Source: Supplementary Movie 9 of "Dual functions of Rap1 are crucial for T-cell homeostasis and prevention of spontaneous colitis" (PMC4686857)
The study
The authors ask how the small GTPase Rap1 affects the way lymphocytes interact with vessel walls under flow, using a mouse pro-B cell line (BAF) expressing human L-selectin and LFA-1, and mouse T cells lacking Rap1.

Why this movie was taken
It is the control of a pair. BAF/LFA-1/L-selectin cells with Rap1a and Rap1b knocked down by shRNA were infected with a control lentivirus; the companion movie shows knockdown cells given active LOK, a kinase that phosphorylates ERM (ezrin, radixin, moesin) proteins. The cells are perfused at 2 dyne per square cm, 37 °C, over a monolayer of the human endothelial line LS12, pre-treated with TNFα. Single panel, phase contrast according to the methods (10x objective), with no fluorescent marker. The methods give 3.3 ms between images; the movie's own frame interval, flow direction and scale are not stated, and no clock or scale bar is visible in the frames supplied. The caption does not say whether the chemokine CXCL12 was present.

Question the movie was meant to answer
How do perfused Rap1-knockdown cells carrying only the control virus move over and interact with the endothelial layer under flow?

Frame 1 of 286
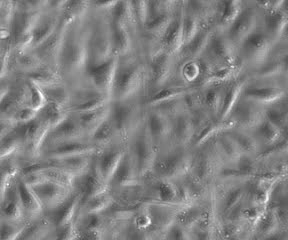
The floor of this system is a TNFα-activated endothelial monolayer, the stand-in for an inflamed vessel wall. It looks confluent here, its elongated cells abutting in swirling groups with no obvious bare gaps. Over it pass pro-B cells carrying human L-selectin and LFA-1. In lymphocytes generally, L-selectin on microvilli forms short-lived bonds with endothelial ligands, so shear makes the cell roll; LFA-1, once activated, binds ICAM-1, which TNFα typically raises, and stops the cell. Active Rap1 normally promotes that LFA-1 activation. ERM proteins tie membrane to cortical actin and shape microvilli, so ERM phosphorylation by LOK could alter tethering and rolling. These Rap1-depleted cells carry only control virus, giving the baseline for the active-LOK cells.

At this moment few perfused cells can be picked out. A rounded, sharply outlined cell sits on the layer right of centre, with less certain candidates near the lower and left edges; one frame cannot tell whether they are rolling, arrested, or loosened endothelial cells. Two short, parallel smears in the lower middle, one enlarged in the close-up, are probably lymphocytes carried past too fast to be resolved during the exposure. If so, they are moving freely near the wall, and flow runs along the smears, in a direction still unknown.

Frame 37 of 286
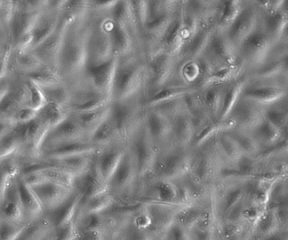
Two Rap1-depleted cells travel along the endothelium with uneven, slowed motion, probably because brief L-selectin bonds keep catching and releasing them. The first enters at the upstream edge, slows markedly once over the layer, then speeds up and slows again without stopping. The second, close behind, moves faster, overtakes it, and slows as it comes sharply into view at the end of the interval.

The two earlier smears are now clearly cells in transit: both move the same way, which sets the flow direction, and the first rolling cell averages only about a sixth of their initial speed. One of them crosses at a steady pace, but the lower one is almost caught beside small rounded bodies near the downstream edge. It drops to about a quarter of its speed, comes sharply into view for two frames, then blurs and leaves, held back by brief bonds or by the bodies in its path. Drag near the wall could explain some slowing, but such irregular speed fits intermittent tethering better.

Neither tracked roller arrests, as expected if LFA-1 is not firmly engaged, though this movie alone cannot assign that to Rap1 loss. The large rounded cell right of centre stays fixed and exceeds the perfused cells in size, so it is more likely a loosened endothelial cell.

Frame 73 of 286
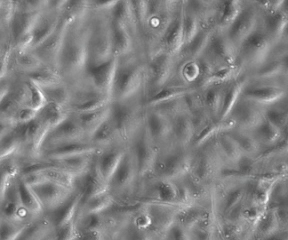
The overtaking Rap1-depleted cell loses its hold on the endothelium while the slower one keeps rolling, so the adhesion holding these cells back is reversible. The overtaking cell, sharp at the start, speeds up over two successive steps until it smears and leaves downstream, approaching the speed of an untethered cell that crosses lower in the field. Its last bonds have probably broken faster than new ones formed.

The slower cell averages roughly a tenth of that free-stream speed. It speeds up midway, then drops to its slowest pace without stopping. Such threefold swings under steady perfusion strengthen the case for changing bond number, most likely L-selectin, over wall drag alone. A third cell has just entered near the lower upstream edge, already slowed to about a fifth of free speed, so it too is probably tethering.

No perfused cell arrests, so rolling has not led to firm LFA-1 adhesion here, though without knowing whether CXCL12 was present, that cannot be pinned on Rap1 loss. The endothelial layer is unchanged.

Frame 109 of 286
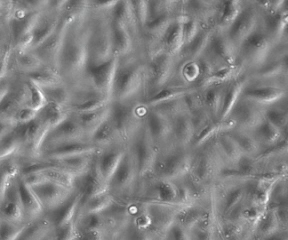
The Rap1-depleted cells still catch on the endothelium from the flow, so tether formation survives the knockdown, but each hold stays provisional. A newcomer in the middle of the layer enters as a fast smear and brakes roughly eightfold by the end. The lower cell first speeds up, then slows step by step to about a sixth of its peak pace. Meanwhile the long-tracked slow roller breaks loose, goes about four times faster and reaches the downstream edge. Another cell along its path accelerates too, slowing only partly at the end, while a later one is held back soon after entering.

Because some cells brake while others accelerate at the same moment, a change in pump flow cannot explain these swings. Each cell probably gains or loses bonds on its own, most likely L-selectin bonds, although weak LFA-1 contacts are not excluded. Three cells are now creeping, but all still advance, so none has clearly arrested.

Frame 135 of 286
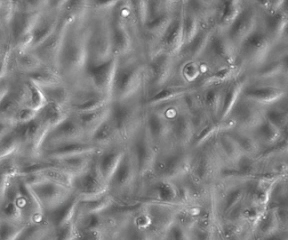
More Rap1-depleted cells are now rolling, and one that was creeping is shaken loose and caught again. At the upper upstream side a newcomer comes up behind this cell and slows sharply as the two touch, overlap and pass each other. The creeping cell had begun to quicken just before, and contact probably broke more of its bonds, because it is swept on as a blur at about half free-stream speed. It then slows three- to fourfold and sharpens, probably as tethers re-form, most likely through L-selectin, while the newcomer accelerates to free-stream speed and leaves downstream. The two share a lane, so wall drag alone is unlikely to separate them so sharply, although they may differ in height.

The mid-layer cell advances nearly three diameters at about a twelfth of free speed, with one brief near-pause, as if new bonds replace broken ones. The lower cell lurches, creeps, then smears forward again, so its hold weakens. Another fast cell appears to brake at the loosened endothelial cell, where bonds or a bump in its path could slow it. Two newcomers creep in at the lower upstream corner. None has clearly arrested.

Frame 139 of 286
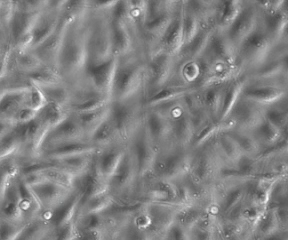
The cell that braked at the loosened endothelial cell escapes, so that hold was brief. It barely moves at first, then speeds up about fourfold, yet ends at only about a fifth of free-stream speed. It has probably lost its strongest bonds or cleared the bump while weaker tethers, most likely L-selectin, still hold it back.

Over the same interval the lower cell does the opposite: after steady travel it drops to roughly half its pace in the last step, partly reversing its earlier loosening. The mid-layer cell covers only about half a diameter, and the upper cell and two upstream newcomers creep on too. The lower-left newcomer is slowest, at about one twenty-fifth of free speed, but still advances, so none is firmly arrested.

Smeared cells pass nearby, one at perhaps two-thirds of the fastest cell's speed. That difference could reflect height in the flow as easily as bonds, so tethering there remains uncertain.

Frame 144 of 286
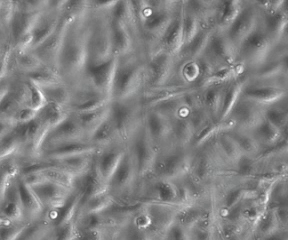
The clearest event is a release beside a cell that stays held. One of the two upstream newcomers speeds up from about a sixth to a third of free-stream speed, blurs, and overtakes its neighbour, which creeps on steadily at about one twenty-fifth. Because the two cells share almost the same stretch of endothelium, local flow alone is unlikely to explain the contrast; the first has probably lost tethers, and may be lifting slightly off the layer.

The upper cell instead slows to less than half its starting pace, so its hold probably strengthens. The cell leaving the loosened endothelial cell does not break free: it crosses a bright neighbouring ridge unevenly, averaging about a seventh of free speed. The mid-layer and lower cells roll on fairly steadily, and another already-slow cell enters at the lower upstream edge.

Three untethered smears cross at different but individually steady speeds, consistent with different heights in the flow. None of the rollers arrests, so rolling still has not matured into firm adhesion here.

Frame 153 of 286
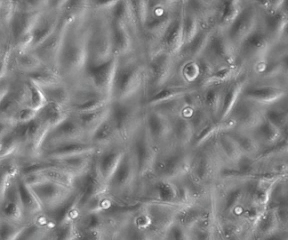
The released Rap1-depleted cell is caught again, so it must have stayed close enough to the endothelium to re-tether. It starts blurred at about a third of free-stream speed, sharpens as it brakes, and ends seven- to eightfold slower, probably because new L-selectin bonds form faster than they break. As it settles, the slow neighbour it overtook loosens, lurching up about sevenfold for a moment before easing to roughly twice its earlier pace, so adjacent cells trade states under the same perfusion.

Two bodies at the lower upstream edge travel as a linked pair: a thin bridge seems to join a larger cell in front to a smaller one behind. The pair brakes sharply from over a third of free-stream speed to a creep. The smaller member, blurring, then swings round from behind to ahead while staying about one diameter away. Near-wall shear tumbling a joined doublet, with brief bonds on the larger cell as a pivot, would explain this better than two separate cells passing.

The mid-layer cell now has the firmest hold, advancing less than half a diameter, perhaps one sixtieth of free speed. The lower downstream cell also slows overall. Even the slowest still creeps forward, so holds strengthen here without clear arrest; weak LFA-1 contacts remain possible.

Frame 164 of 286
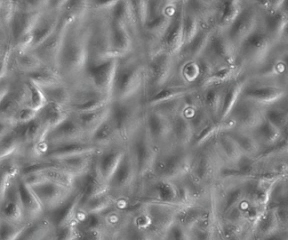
The linked pair of Rap1-depleted cells keeps turning as it travels: its spacing stays near one cell diameter while the larger member swings round the smaller from behind to in front, blurring as it does so. The smaller probably slows on new bonds and now acts as the pivot, so wall contact may have passed from one member to the other. The smaller could be a cell fragment or a dying cell.

Elsewhere holds keep changing. A newcomer enters slowly at the upstream edge, breaks into a smear at over half the speed of an untethered cell passing above, then is caught at a raised endothelial margin, where bonds or the ridge could brake it. The recaptured roller loosens in the last step, and the lower downstream cell nearly stalls, then also loosens.

The mid-layer cell is now close to arrest, advancing only about a fifth of its diameter while others roll on. Weak LFA-1 bonds might contribute, but it still creeps forward.

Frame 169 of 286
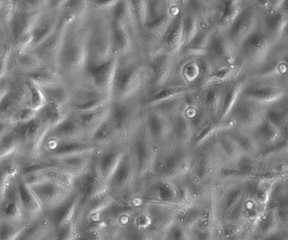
The coupled pair at the lower upstream side is tumbling end over end as it travels: the smaller member moves from behind the larger cell to ahead of it, while their spacing stays near one cell diameter. This supports physical attachment. Near-wall shear could drive the turning, with brief bonds on whichever partner touches the endothelium adding torque, although the two overlap or blur midway.

The cell caught at the raised endothelial margin slips past, accelerating gently to about a sixth of free-stream speed, so that hold was temporary. Of two neighbouring rollers just downstream, the leader speeds up in the last step while the follower slows about twofold, again pointing to bond turnover in each cell.

The mid-layer cell and the one nearing the downstream edge each creep only about a fifth of a diameter. An untethered cell crosses above at a steady speed roughly forty times faster. The slow cells' bonds resist drag well, perhaps with some LFA-1 help, but neither has fully arrested.

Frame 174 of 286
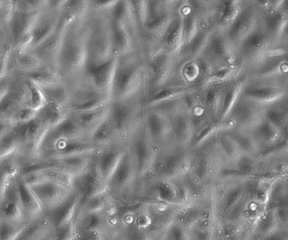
The near-arrested mid-layer cell comes loose, so even the firmest hold in these Rap1-depleted cells was a slow, reversible state rather than arrest. It now rolls almost a full diameter at about a tenth of the speed of the untethered cell crossing above, after creeping only a fifth of a diameter last interval. Its tethers, most likely L-selectin, probably turn over faster now. The cell at the downstream edge still creeps as before, so local bonding rather than pump flow explains the change.

The leading lower roller stays fast, at about a third of free speed, and blurs as it passes along the ridge, perhaps riding higher off the layer. Its follower creeps several times slower, toward a fixed rounded body. The cell freed from the raised margin slows by nearly half.

The coupled pair turns again: the larger member swings from behind to alongside the smaller at constant spacing, blurring while the smaller sharpens. Probably the smaller is touching the endothelium and serving as the pivot.

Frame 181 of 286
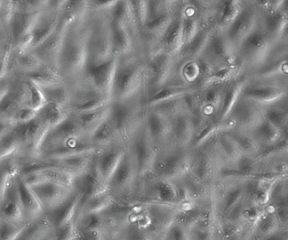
The lower follower comes to a near-standstill against the fixed rounded body, and the coupled pair runs into it from behind. The follower advances only a fraction of a diameter before halting, so the body probably blocks or shields it from flow. The halt is therefore weak evidence for firm LFA-1 arrest. The pair's larger member slows about fivefold and sharpens, probably as new tethers, most likely L-selectin, draw it to the endothelium. It then speeds up and blurs over the crowded group, where the smaller member and the follower become hard to tell apart.

Elsewhere these Rap1-depleted cells keep rolling independently. The mid-layer cell almost pauses, then accelerates again, while the upstream roller slows late after about one diameter. The leading lower roller sharpens along the ridge, then lurches and blurs, as if settling and lifting again. A lower downstream cell crosses a bright endothelial ridge by about two diameters, while the one at the upper downstream edge barely creeps.

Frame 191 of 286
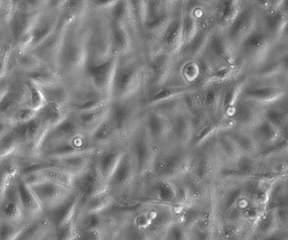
The lower follower works its way past the fixed rounded body, supporting the view that its halt was obstruction rather than firm LFA-1 arrest. It advances in small steps, then jumps, covering about two diameters. The coupled pair clears the same crowd still joined: its members regain their one-diameter spacing, speed up, blur and sharpen again on the far side, probably as contact with the endothelium resumes.

The cell at the upper downstream edge gives the firmest hold so far and the clearest sudden release. It stays almost still for most of the interval, advancing only about a tenth of a diameter, then lets go and is gone within two frames. No obstacle is visible, although anything beyond the field edge is unseen. Bonds strong enough to resist the flow, perhaps with some LFA-1 help, probably failed together.

The leading lower roller leaps as a smear, then slows about threefold and sharpens, so it is re-caught, most likely by L-selectin. The lower downstream cell instead blurs and leaves the field. The mid-layer cell hesitates at an elongated endothelial ridge, then lurches past it. Capture still occurs, but none of the holds followed here has lasted.

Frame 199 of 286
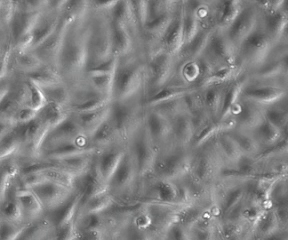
The coupled pair of Rap1-depleted cells turns over once more and is caught again by the endothelium. The smaller member brakes step by step, while the larger blurs and swings alongside and then ahead of it. The larger cell sharpens as both nearly halt, fitting a pivot through the smaller cell followed by contact of the larger; new bonds, most likely L-selectin, could anchor both.

The follower does the opposite: clear of the rounded body, it creeps, then speeds up severalfold and blurs, so its tethers probably fail or it lifts slightly. The leading lower roller travels almost three diameters to a bright endothelial ridge at about a sixth of free speed.

The mid-layer, upper and upstream rollers each creep less than a diameter, roughly 25 to 50 times slower than an untethered cell crossing steadily upstream. Such slow motion suggests well-supported tethers, perhaps with weak LFA-1 help, but all three still advance, so firm arrest remains absent.

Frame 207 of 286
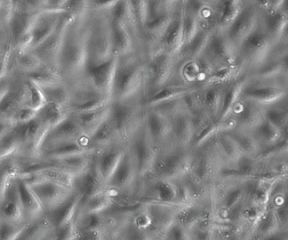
The endothelium captures another Rap1-depleted cell straight out of fast flow. The cell crosses the middle of the layer as a smear, slows gradually, then sharpens as it passes the loosened endothelial cell, ending about fivefold slower. An earlier cell braked there too, so the protruding cell probably acts as a physical obstacle, perhaps helped by L-selectin bonds.

The coupled pair's hold proves fragile under contact. Both members barely move until the follower runs into them from behind; then the larger blurs and advances, while the smaller is lost in a pair of streaks beside it. Collision probably broke or overloaded the tethers, though whether the doublet has split is unclear.

The leading lower roller leaves its bright ridge, then slows severalfold and sharpens just beyond it. The mid-layer, upper and upstream rollers each creep only about a quarter to under half a diameter. Another smear crosses the lower layer at fairly steady speed, apparently untethered. Slow rolling therefore persists, still without clear arrest.

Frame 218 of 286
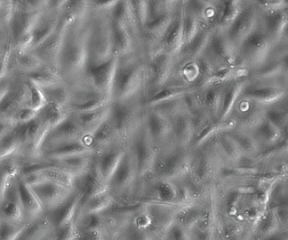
Release and holding occur side by side again. The Rap1-depleted cell caught beside the loosened endothelial cell creeps about one diameter, then surges roughly eightfold and blurs over the ridge beyond, at about half free-stream speed, so its capture was brief. The fast cell crossing the lower layer is only half caught: it slows to under half of free-stream speed and briefly sharpens, then blurs and roughly doubles its pace, as if a few tethers, most likely L-selectin, formed and failed. Another fast cell reaches the loosened endothelial cell without visible braking.

After the collision, the follower shoots ahead, checks for a moment at the rounded bodies and leaves. The doublet survives: its smaller member swings from behind the larger to ahead of it within a few frames, again about one diameter away. The two then stop, with almost no measurable advance for the rest of the interval, one of the nearest approaches to arrest so far. Rounded bodies lie just downstream, so obstruction could explain this as well as bonds, including LFA-1.

The leading lower roller creeps to the downstream edge at about a thirtieth of free speed and quickens only as it slips out. The mid-layer, upper and upstream rollers each creep about half a diameter or less.

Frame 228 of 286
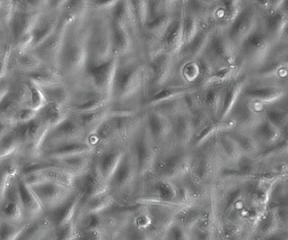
The endothelium re-catches the cell that had just escaped the loosened endothelial cell, while releasing another along the same lane. The first brakes from about a third of free-stream speed to roughly a fourteenth and sharpens, probably as L-selectin bonds re-form. The second pauses just past the loosened cell at about a tenth of free speed, then blurs and accelerates to about two-thirds, passing the recaptured cell without visibly dislodging it.

Near the end the most firmly held cells loosen within about five frames of one another. The upstream roller leaves a near-standstill, covers over half a diameter at about a tenth of free speed, then slows again. The doublet ends its near-arrest, both members advancing about half a diameter and shifting sideways with their spacing kept. The mid-layer cell speeds up more than tenfold and blurs, as if tethers failed, and the upper roller moves somewhat faster. Their bonds may have failed independently, but a brief shared disturbance of the flow is possible here, even though an untethered cell keeps a fairly steady pace and the recaptured cell goes on braking.

No arrest has lasted in these Rap1-depleted cells.

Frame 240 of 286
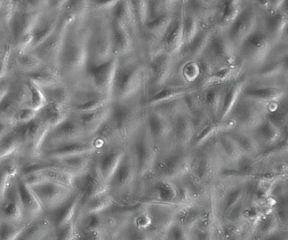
The endothelium regains the mid-layer Rap1-depleted cell whose tethers seemed to have failed. It sharpens and brakes about threefold, to roughly one twentieth of free-stream speed, probably as L-selectin bonds re-form. An untethered cell sweeps close behind and past it without dislodging it.

The upper roller does the reverse: after its long creep it breaks into a smear within one step and leaves at about two-thirds of free speed, so prolonged slow rolling was not a step toward arrest. The cell re-caught earlier creeps out at the downstream edge.

The doublet escapes the rounded bodies just as a fast cell passes beside it. It lurches forward over about two steps, then slows sharply at a bright endothelial ridge, both members still close together. A glancing contact or disturbed flow may have freed it, and the ridge may now obstruct it as much as bonds hold it.

The upstream roller nearly stalls for most of the interval, then advances about half a diameter, so this hold also yields.

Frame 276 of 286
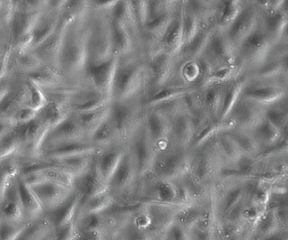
The last roller in view shows tether loss and recovery in one run, while several other Rap1-depleted cells pass without being caught. This upstream roller creeps about half a diameter, surges roughly fourfold, then brakes over three successive steps. It sharpens as it slows and quickens slightly at the end. At its peak it reaches only about a fifth of the speed of the fast cells nearby, so it probably lost some tethers but kept contact with the endothelium. Gradual braking fits L-selectin bonds re-forming a few at a time.

The mid-layer cell creeps out at the downstream edge without breaking into a smear. The doublet clears its ridge and leaves still about one diameter apart, so that hold was temporary and its members stayed attached.

At least four smears cross at fairly steady speeds, one at roughly two-thirds of the others'. They may ride too high to tether, so missed capture need not mean weak adhesion. No firm arrest appears, though without knowing whether CXCL12 was present, this cannot be assigned to Rap1 loss.

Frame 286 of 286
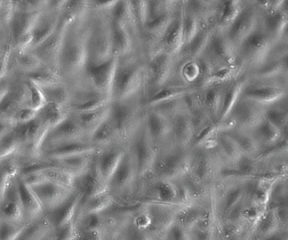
The last Rap1-depleted roller never settles: the re-caught cell quickens again and travels about five of its own diameters along the endothelium. It blurs early, then sharpens and slows by about a third at the lower end of a bright endothelial ridge. It slips past within a couple of frames and blurs again, so that contact was a hesitation rather than a capture. Brief L-selectin bonds could cause it, but so could the ridge acting as an obstacle. The cell still moves several times slower than the smears, so it probably keeps some contact with the layer.

The rounded bodies and the monolayer do not change. Over the whole movie, these control-virus cells tether, roll unevenly and let go, and no followed cell clearly arrests. That fits bonds that form readily but turn over before LFA-1 stabilises them. Whether active LOK changes this needs the companion movie, and a role for Rap1 needs cells that still have it.

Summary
Perfused Rap1-depleted pro-B cells repeatedly switch between free flow and slow rolling on TNFα-activated endothelium. Each cell probably gains and loses short-lived bonds, most likely through L-selectin, while shear pushes it downstream. Times are frame numbers, because the frame interval is not stated.

Few cells interact at frame 1. By 37 two are slowed, and by 73 one has escaped while the other rolls on. From 109 to 144 more cells are caught, and neighbours brake and accelerate at the same moment, which argues against pump changes. At 111–123 a creeping cell is shaken loose as another runs into it, then is caught again, and at 153 a released cell is re-caught. The mid-layer cell nearly stalls by 164–169, then loosens by 174. A cell at the downstream edge holds almost still at 176–189, the firmest hold followed, then lets go within two frames. Other near-stalls, at 181 and 218, occur beside rounded bodies, so obstruction may explain them. Around 224–229 the slowest cells loosen almost together, so a brief shared flow disturbance is possible there. The upper roller breaks away by 240. By 276 most rollers have left, and at 286 the last is still moving. No followed cell shows lasting arrest, and the endothelium barely changes.

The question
Rap1-knockdown cells with control virus tether readily, roll slowly and unevenly, and most release again; others pass without visible capture. On average between two and three slow cells are in view at once. The movie clearly shows this in one field: recapture at 123–135, neighbouring cells trading states at 144–153, loss of the mid-layer hold at 174 and of the edge hold at 191, and release after prolonged creeping at 240.

The companion movies give this meaning. With active LOK, on what looks like the same patch of monolayer, smears still cross but hardly any cell rolls: about 0.15 slow cells per frame against 2.6 here by the same count. Control cells in another pair of movies also roll rarely, while Rap1-knockdown cells roll often. So Rap1 loss appears to go with more rolling, and active LOK with its near disappearance. These are single fields, and delivered cell numbers were not matched.

Why is answered only partly. A later lymphocyte study describes Rap1-GDP as keeping cells rigid through LOK and ERM phosphorylation (PMC7325102), which would fit: a softer or reshaped surface could form more bonds. No label here reports bonds, ERM phosphorylation or stiffness. CXCL12 is unspecified and the recording may be too short for arrest, so lack of arrest cannot be assigned to Rap1 loss.

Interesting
A doublet turns end over end yet stays about one diameter apart (147–245), with an apparent thin bridge at 145–149, and it survives a collision at 206–209. Its members are very probably physically joined, with the one touching the endothelium acting as a pivot. Attachment is fairly certain; the pivot is a guess. Membrane and viability dyes with faster imaging could separate an aggregate, unfinished division and a cell fragment.

Several cells slow at the loosened endothelial cell, raised margins, ridges or rounded bodies (11, 135, 164, 207–228). Surface relief may help capture by blocking cells or altering local flow. The association is moderately convincing; the cause is uncertain. Mapping height and ligand, then comparing flat ligand-coated surfaces and L-selectin blockade, would test it.

Some rollers creep 25–50 times slower than untethered cells (169, 199), and the edge cell slower still. Other work finds that intermediate-affinity LFA-1 supports slow rolling, and in neutrophils blocking both the Rap1–talin and Riam–talin routes speeds it up (PMC8417109), so residual LFA-1 contacts might help here, but L-selectin alone could suffice. Confidence is low; blocking LFA-1 or ICAM-1 and comparing speed and pause distributions would test it.

